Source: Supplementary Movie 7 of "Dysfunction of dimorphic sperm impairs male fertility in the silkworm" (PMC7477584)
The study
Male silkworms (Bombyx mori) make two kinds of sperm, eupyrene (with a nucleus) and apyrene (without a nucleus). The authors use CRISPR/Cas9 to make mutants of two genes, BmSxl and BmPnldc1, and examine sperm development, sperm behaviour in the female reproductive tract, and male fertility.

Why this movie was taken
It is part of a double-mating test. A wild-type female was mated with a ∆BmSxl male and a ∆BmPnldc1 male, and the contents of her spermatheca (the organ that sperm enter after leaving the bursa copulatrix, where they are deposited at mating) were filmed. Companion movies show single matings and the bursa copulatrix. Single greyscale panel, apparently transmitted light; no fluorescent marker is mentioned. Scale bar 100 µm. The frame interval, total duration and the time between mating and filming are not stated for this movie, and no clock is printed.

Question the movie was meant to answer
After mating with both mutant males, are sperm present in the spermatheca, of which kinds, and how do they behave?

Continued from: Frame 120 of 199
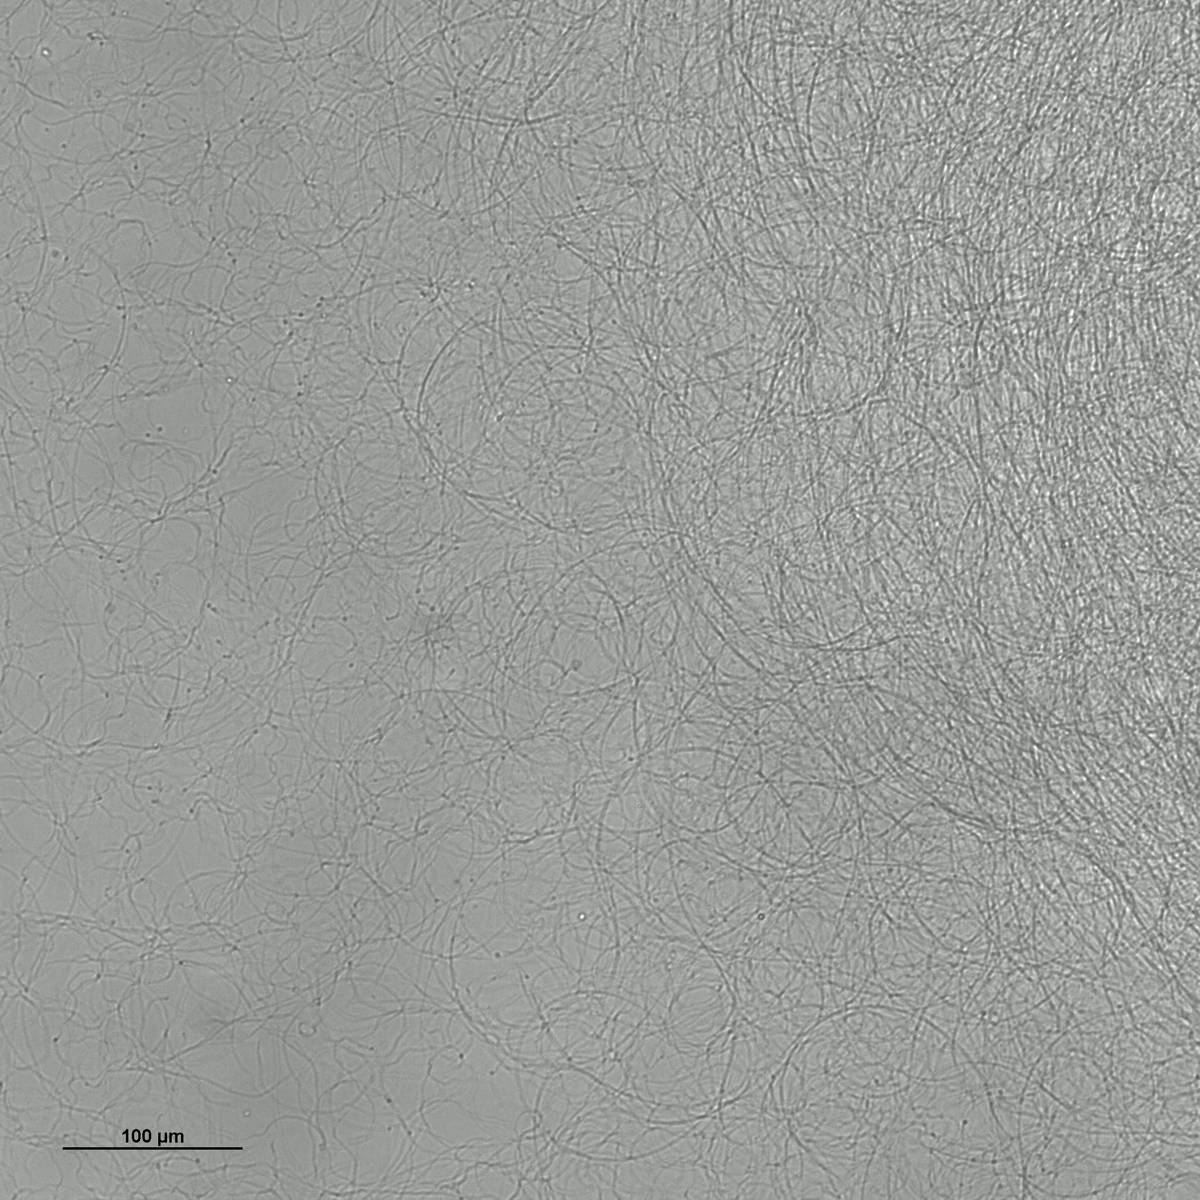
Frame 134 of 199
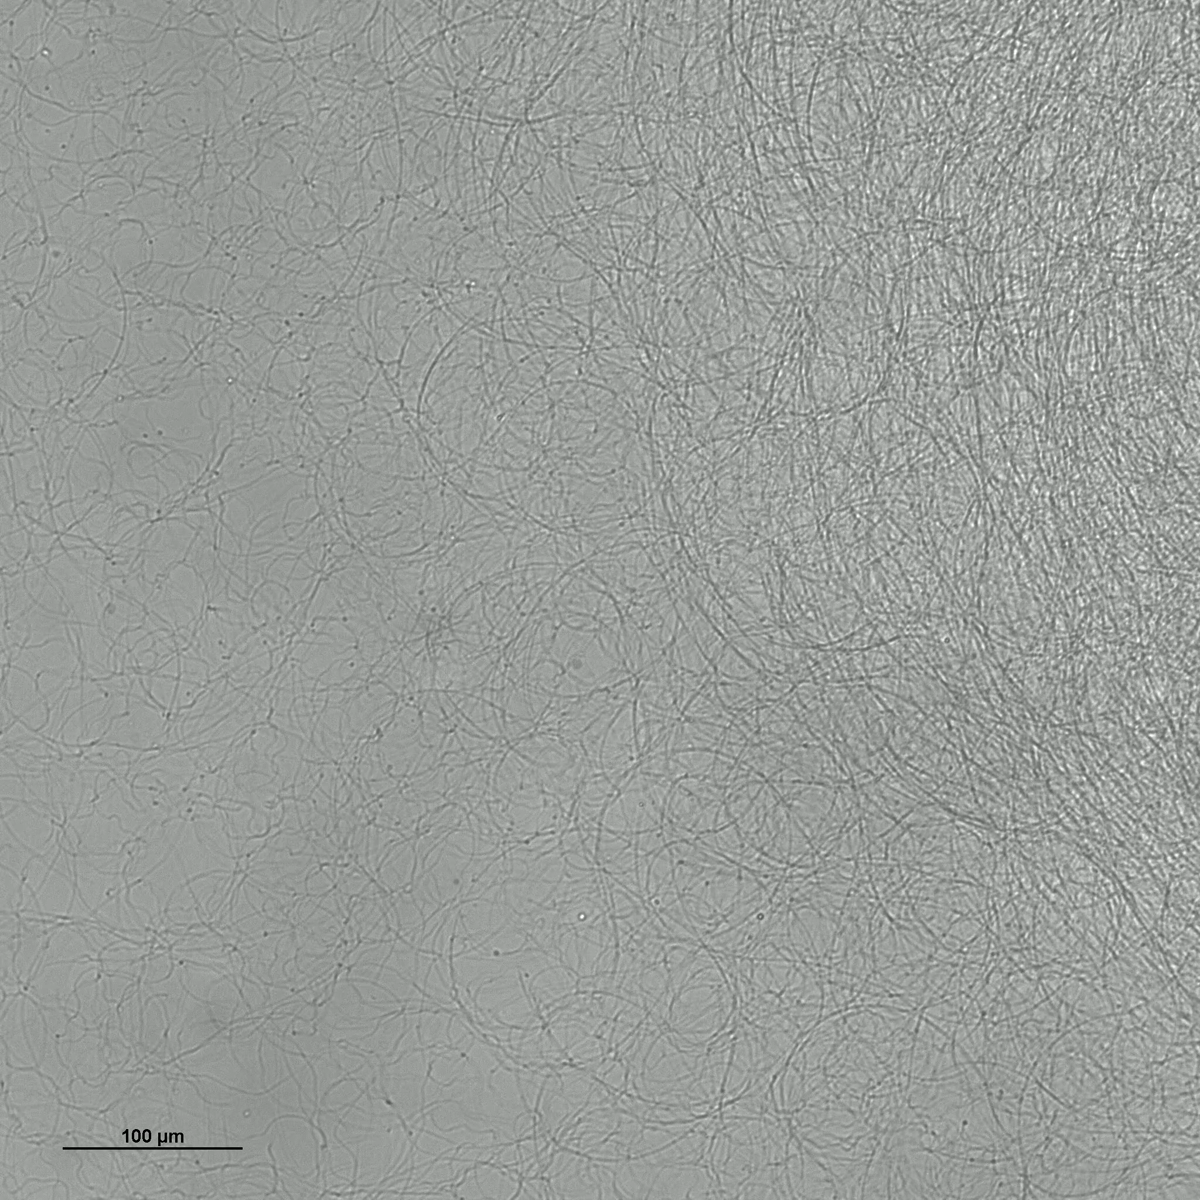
The sperm show no change of state as a population: single flagella go on bending and re-crossing, while the mat, its bordering arcs, the dense tuft, the stars and the broad loops keep their places. Fine threads along the mat's lower border still shift in small steps, so the axonemes are probably still powered. In the loose region the larger ring of the old figure-eight stays open, so its unwinding has not reversed.

The difference between places is now plain. Sparse sperm have largely traded their earlier curves for new ones, whereas the flagella deep in the mat lie almost where they did at the start. Crowding therefore probably sets how much of each cell's bending becomes a change of position.

None of this distinguishes apyrene from eupyrene sperm by movement.

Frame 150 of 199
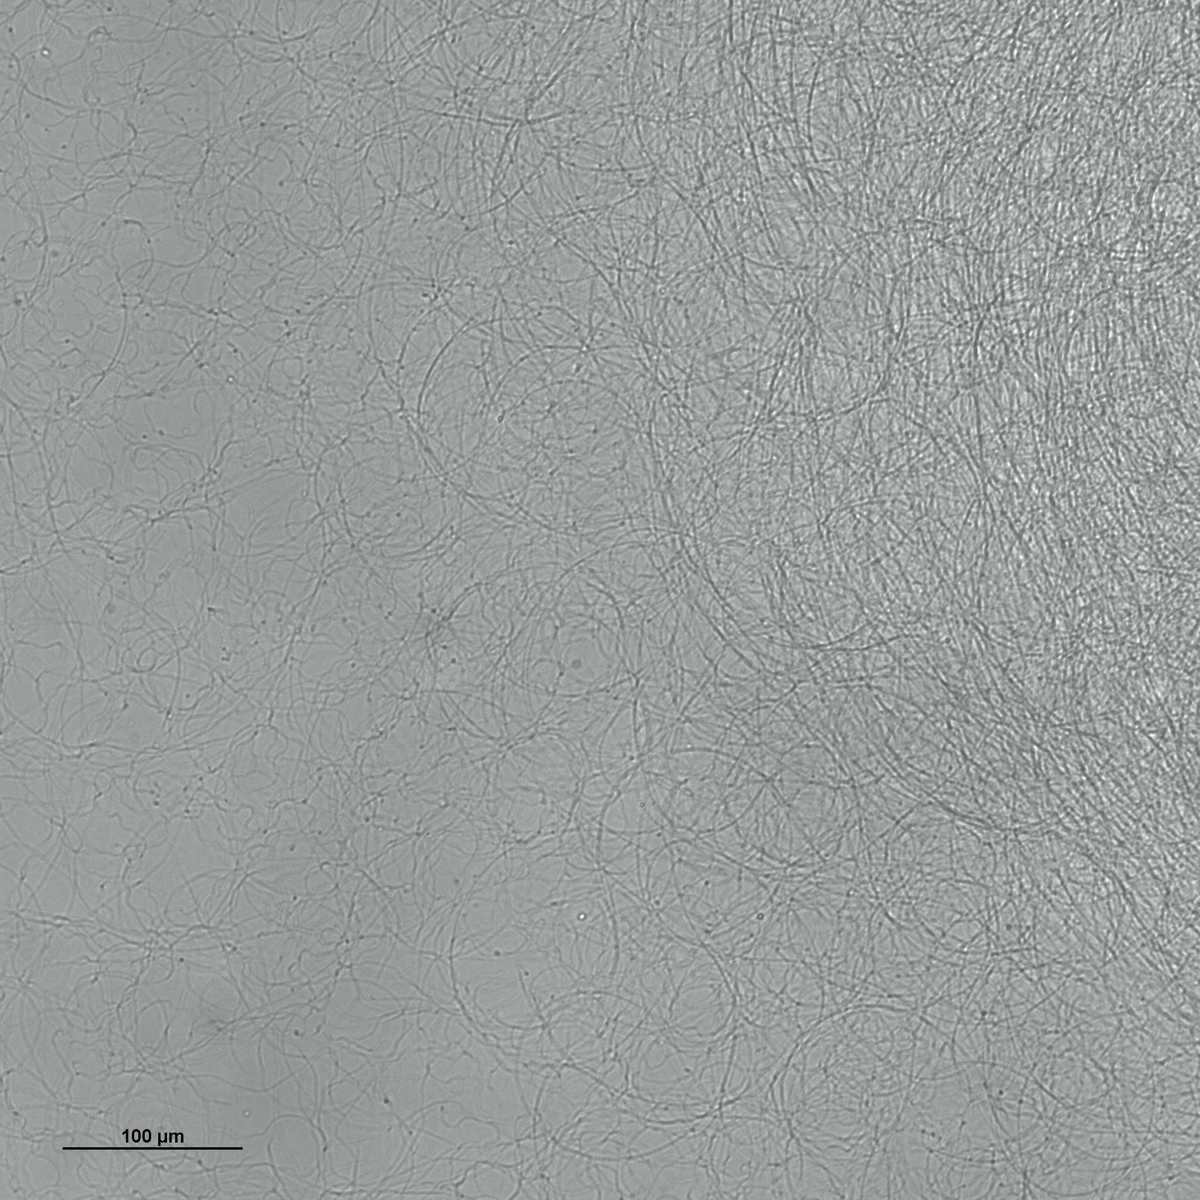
The sperm remain active but confined, with no visible change in the population's state. Along the mat's lower border, fine flagella still re-cross in small steps while the thick arcs and the nearby round particle hold position, so the axonemes are probably still powered without carrying the cells anywhere.

In the loose region the last closed ring of the old figure-eight has opened, leaving wavy strands that still meet at the same points. The coil has unwound without its ends letting go, which fits flagella tethered or hooked at contacts and free to bend between them. The slowness of the change leaves open whether the cell did this itself or was drawn out by its neighbours.

The stars near the mat and the broad loops keep their centres and outlines, so the lasting framework and the shifting fine threads still coexist. Sperm type remains unresolved.

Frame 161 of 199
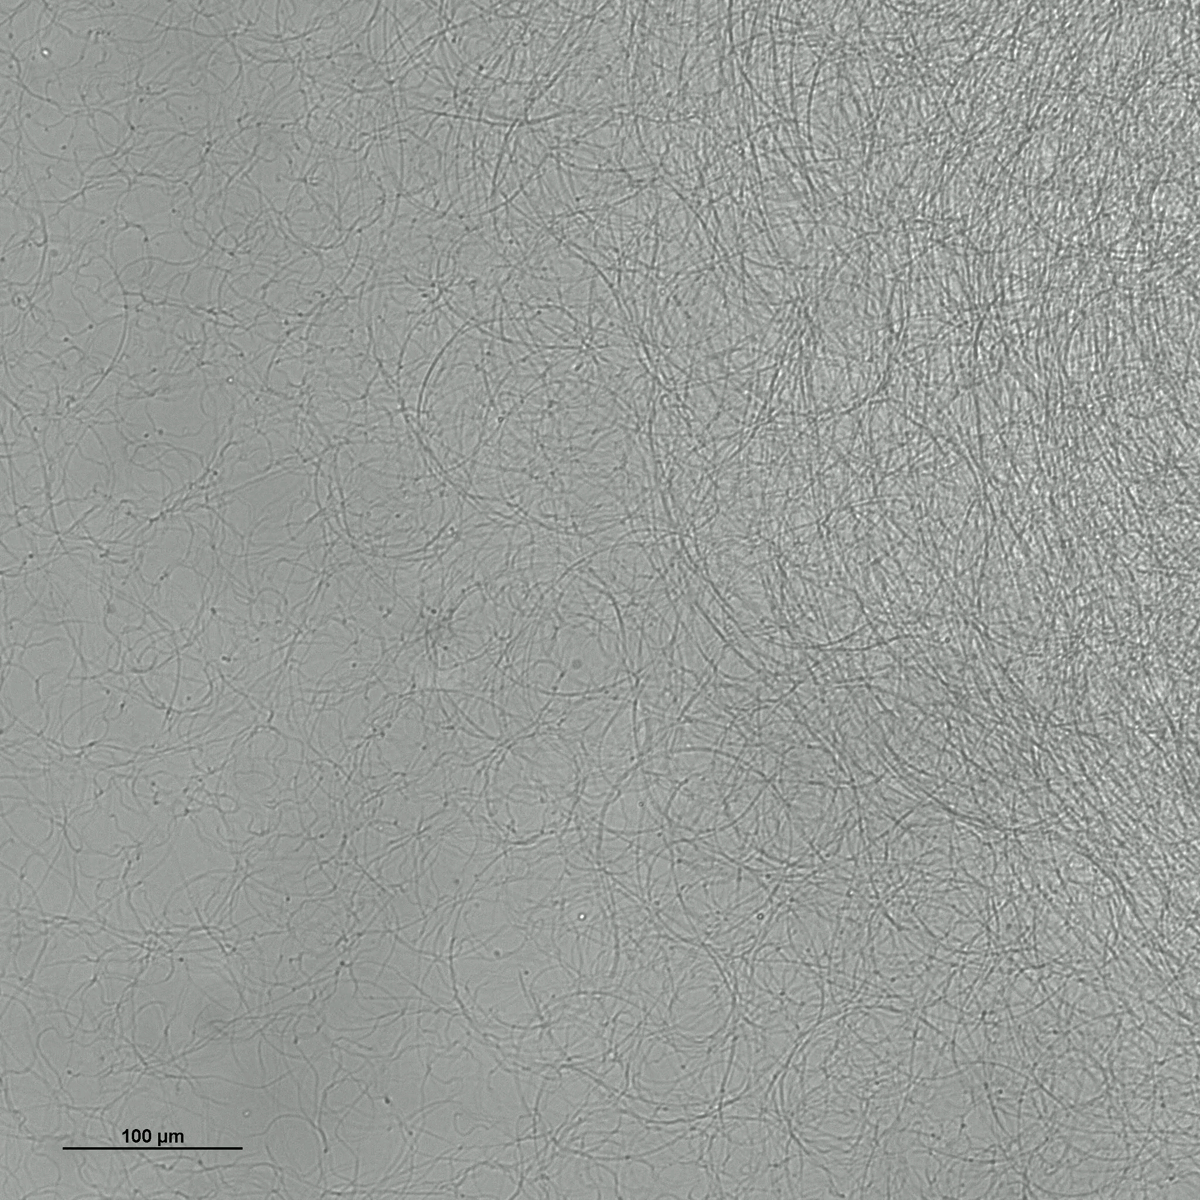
The sperm remain active but confined. In the loose region above the tuft, several long threads trace the lower rim of a rounded loop roughly 70 to 80 µm across, and this rim has been there throughout; only its finer strands change. The similar curvature of separate loops may reflect the natural bend of long flagella near glass, with neighbours aligning by contact, but no cell can be followed around one. Loops of this kind fit the longer eupyrene form better than the wavy threads seen after the ∆BmPnldc1 mating alone, without proving it.

Among the sparse sperm, a dark flagellar tip appears to shift by a few micrometres while dots beside it stay in place, again showing that single cells move locally rather than with a current.

The stars and the tuft hold. Along the mat's lower border, fine flagella re-cross in small steps around persistent arcs, without outward spread or an obvious loss of activity. Sperm type remains unproven.

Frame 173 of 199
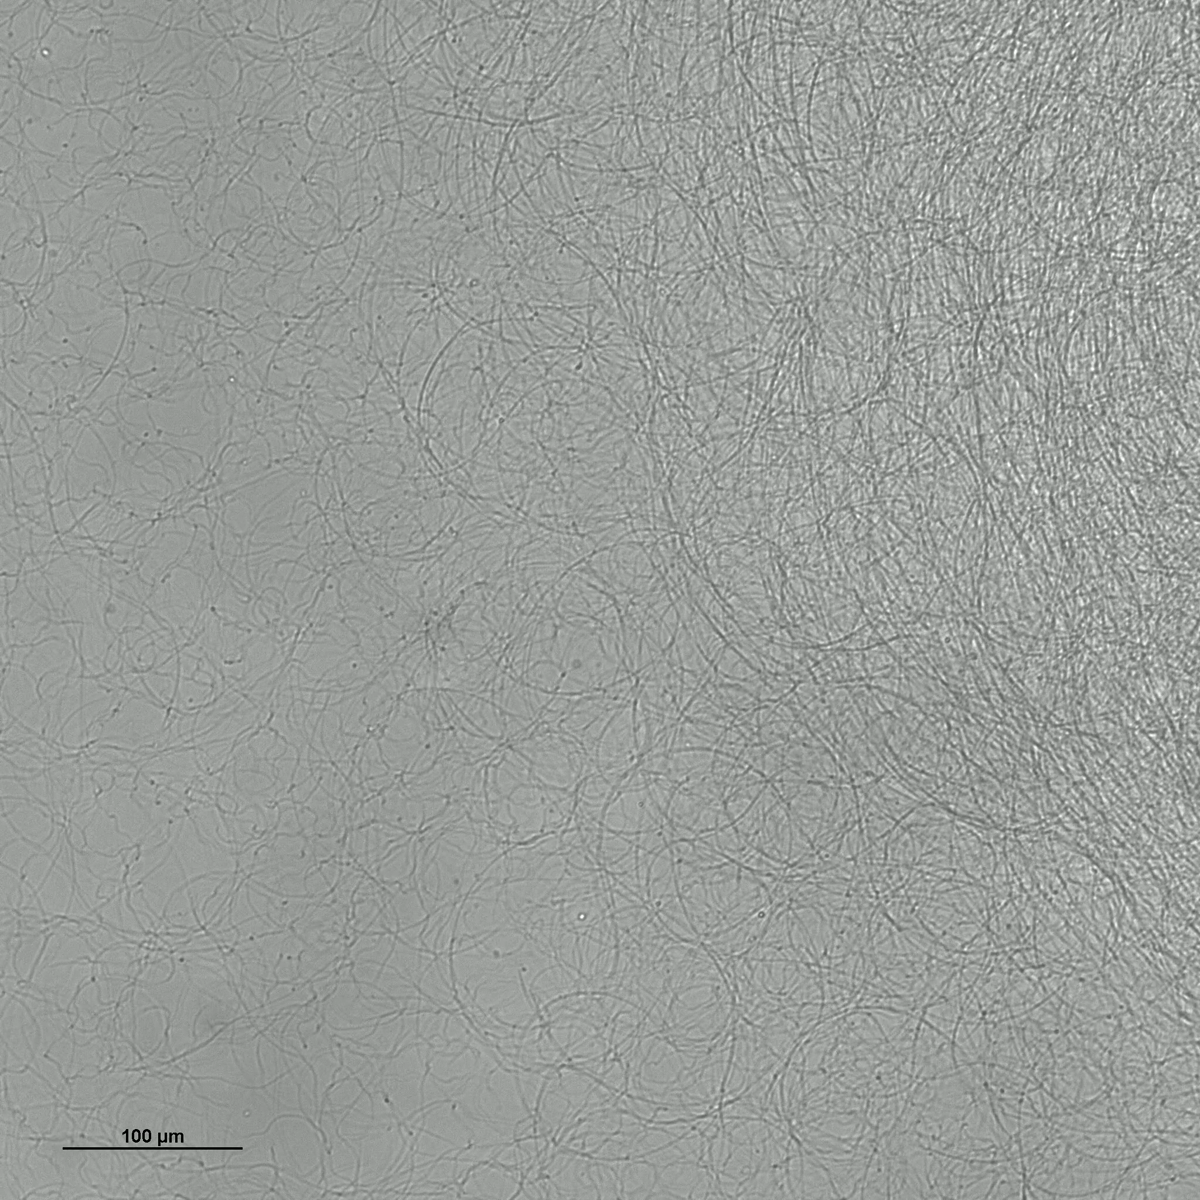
The sperm remain active but confined, and their larger shared curves hold. The lower rim of the rounded loop above the tuft and the larger loop beside the mat both keep their outlines, while finer flagella around them take new curves. A loop outline is therefore far more lasting than the fine threads around it, either because several cells share it or because long smooth flagella relax into that curve and stay.

The tuft keeps its place with about as many rays as before, although individual rays swing to new directions, and the star inside the larger loop keeps its centre. Their cores may be attached while the free lengths around them still flex.

Along the mat's lower border, fine threads re-cross in small steps around persistent arcs, with no spread or clear slowing, so the axonemes are probably still powered. Sperm type remains unresolved.

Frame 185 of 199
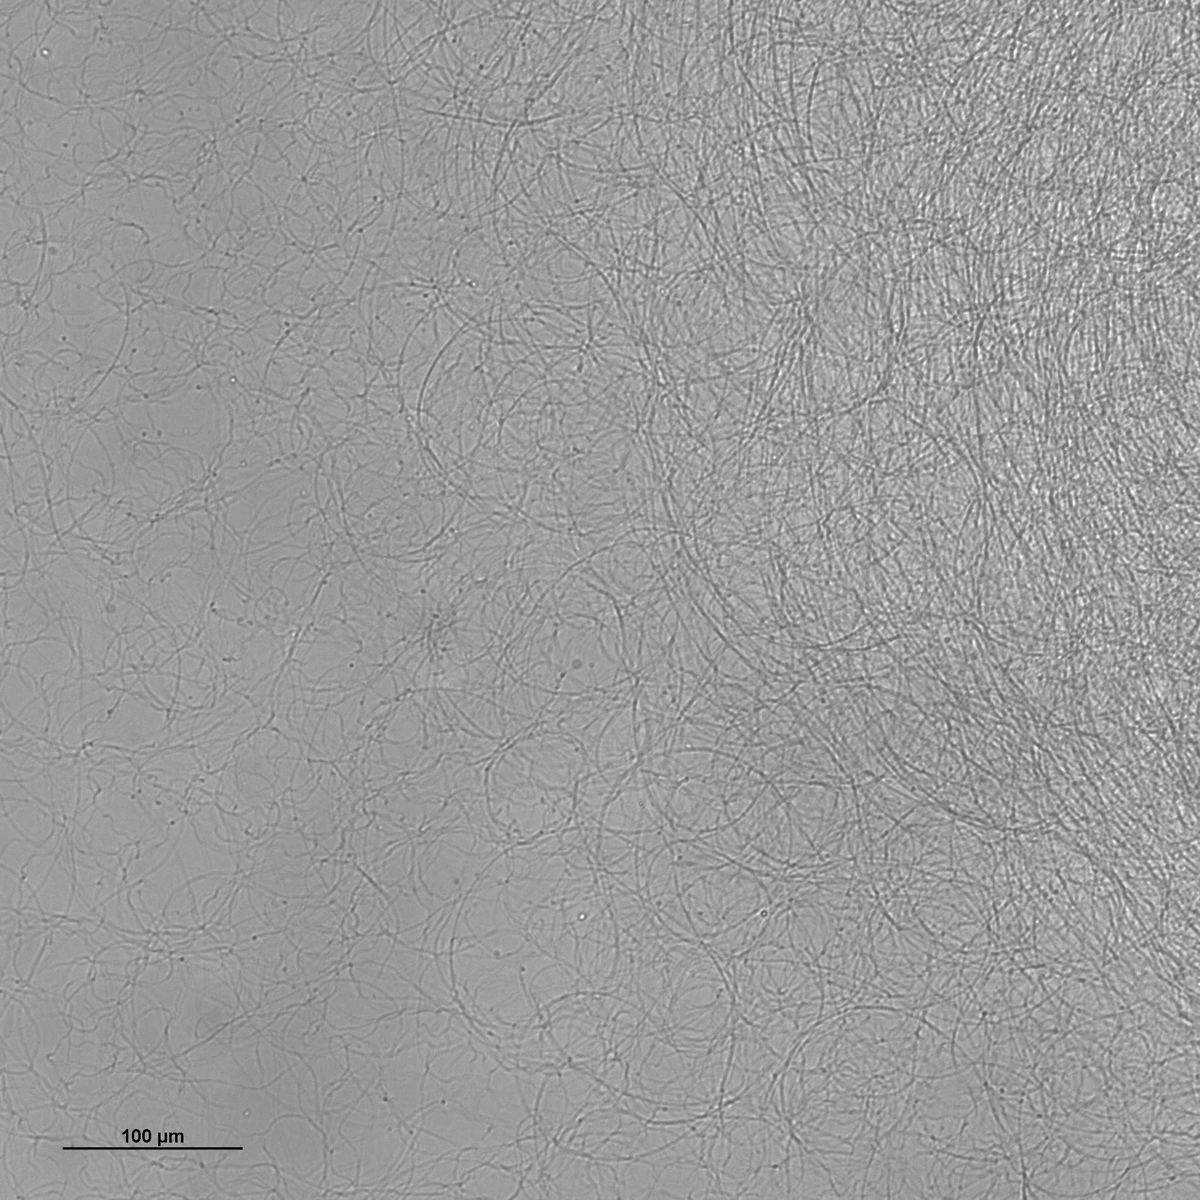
The sperm show no visible change of state: individual flagella keep bending in small steps while the population stays confined. Fine threads just inside the mat's lower edge re-cross between thick arcs that keep their course, but the loose sperm rearrange most, and deep in the mat the pattern is almost still. A fan of flagella converging within the mat also keeps its place, although its separate rays shift. Meeting points that outlast single bends are therefore not limited to the loose region. Crowding alone could hold this one, since many neighbours press on it, so it is weaker evidence for attachment than the isolated tuft, which also stays put.

The star inside the large loop persists beside moving threads, making a purely chance crossing less likely there. With no outward spread or clear slowing, the axonemes are probably still powered, but most of their work goes into reshaping an entangled network. Sperm type and paternity remain unresolved.

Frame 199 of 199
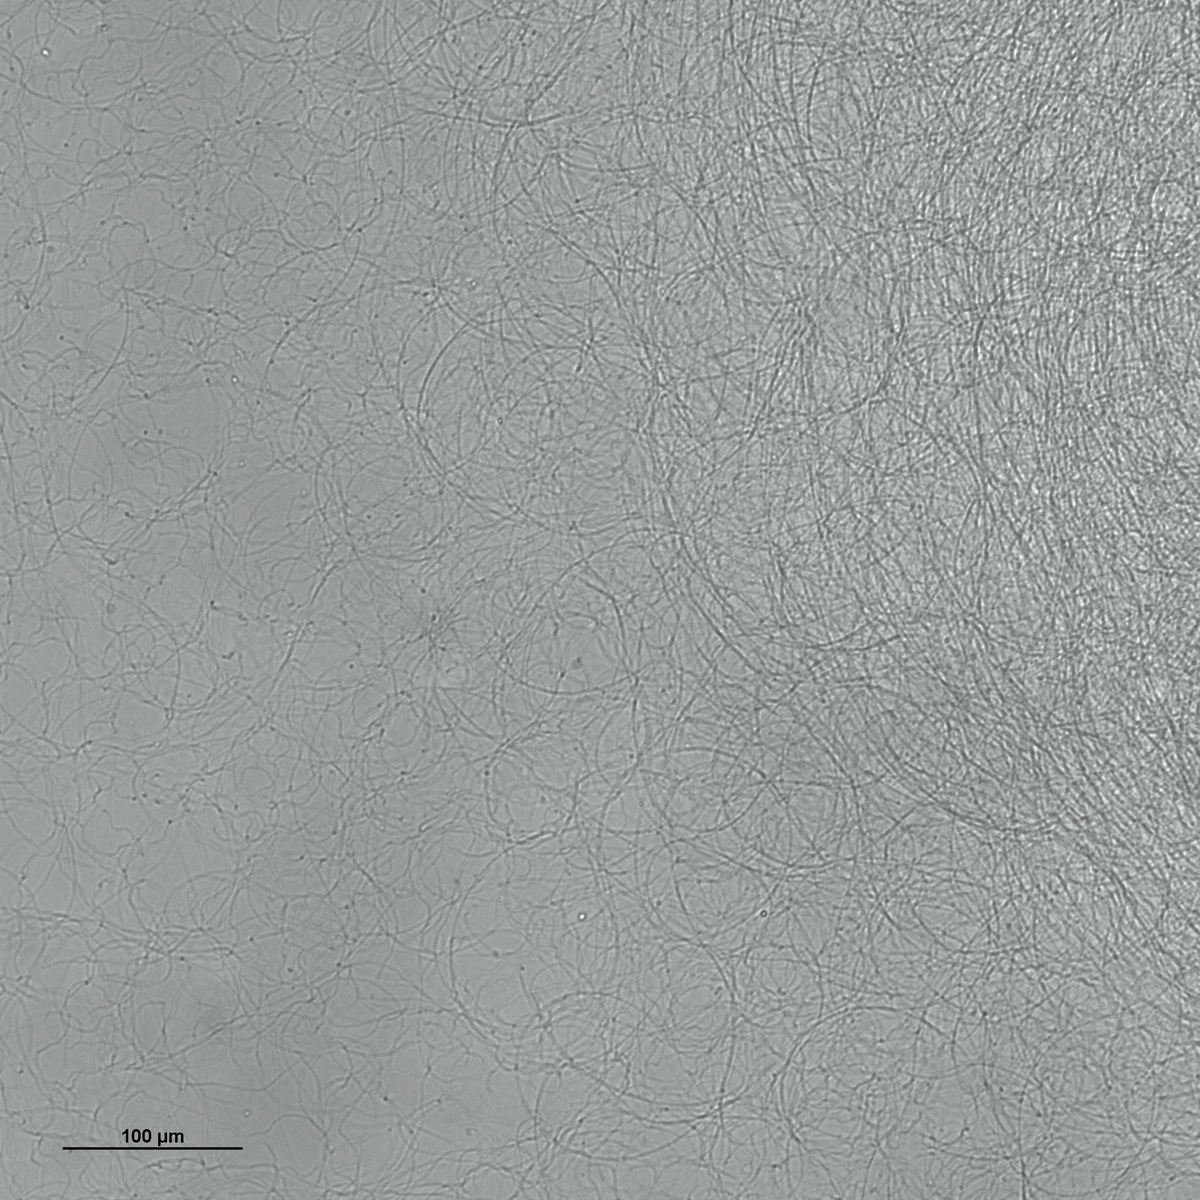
The sperm end the movie as they began it, alive and flexing but confined. Loose flagella again change curves and crossings, and fine threads at the mat's edge shift between arcs that hold their course. Since the start, the sparse sperm have almost entirely rearranged, whereas the deep mat has hardly changed. The tuft and the star inside the large loop keep their centres, which still fits loose adhesion or entanglement at a few points. Without a clear slowing, the moving cells are probably still fuelled, though some flagella may only be pushed by their neighbours.

The movie therefore shows many individual, at least partly motile sperm in the spermatheca after the double mating, with no obvious intact bundles. Apyrene sperm, probably from the ∆BmPnldc1 male, could account for the wavy, dot-ended threads and their movement. They account less easily for the long smooth arcs and loops, which the companion wild-type spermatheca shares and the ∆BmPnldc1 mating alone does not obviously show. Eupyrene sperm from the ∆BmSxl male are thus likely to be present, brought there with apyrene help, but that needs a nuclear stain or fertilized eggs to confirm.

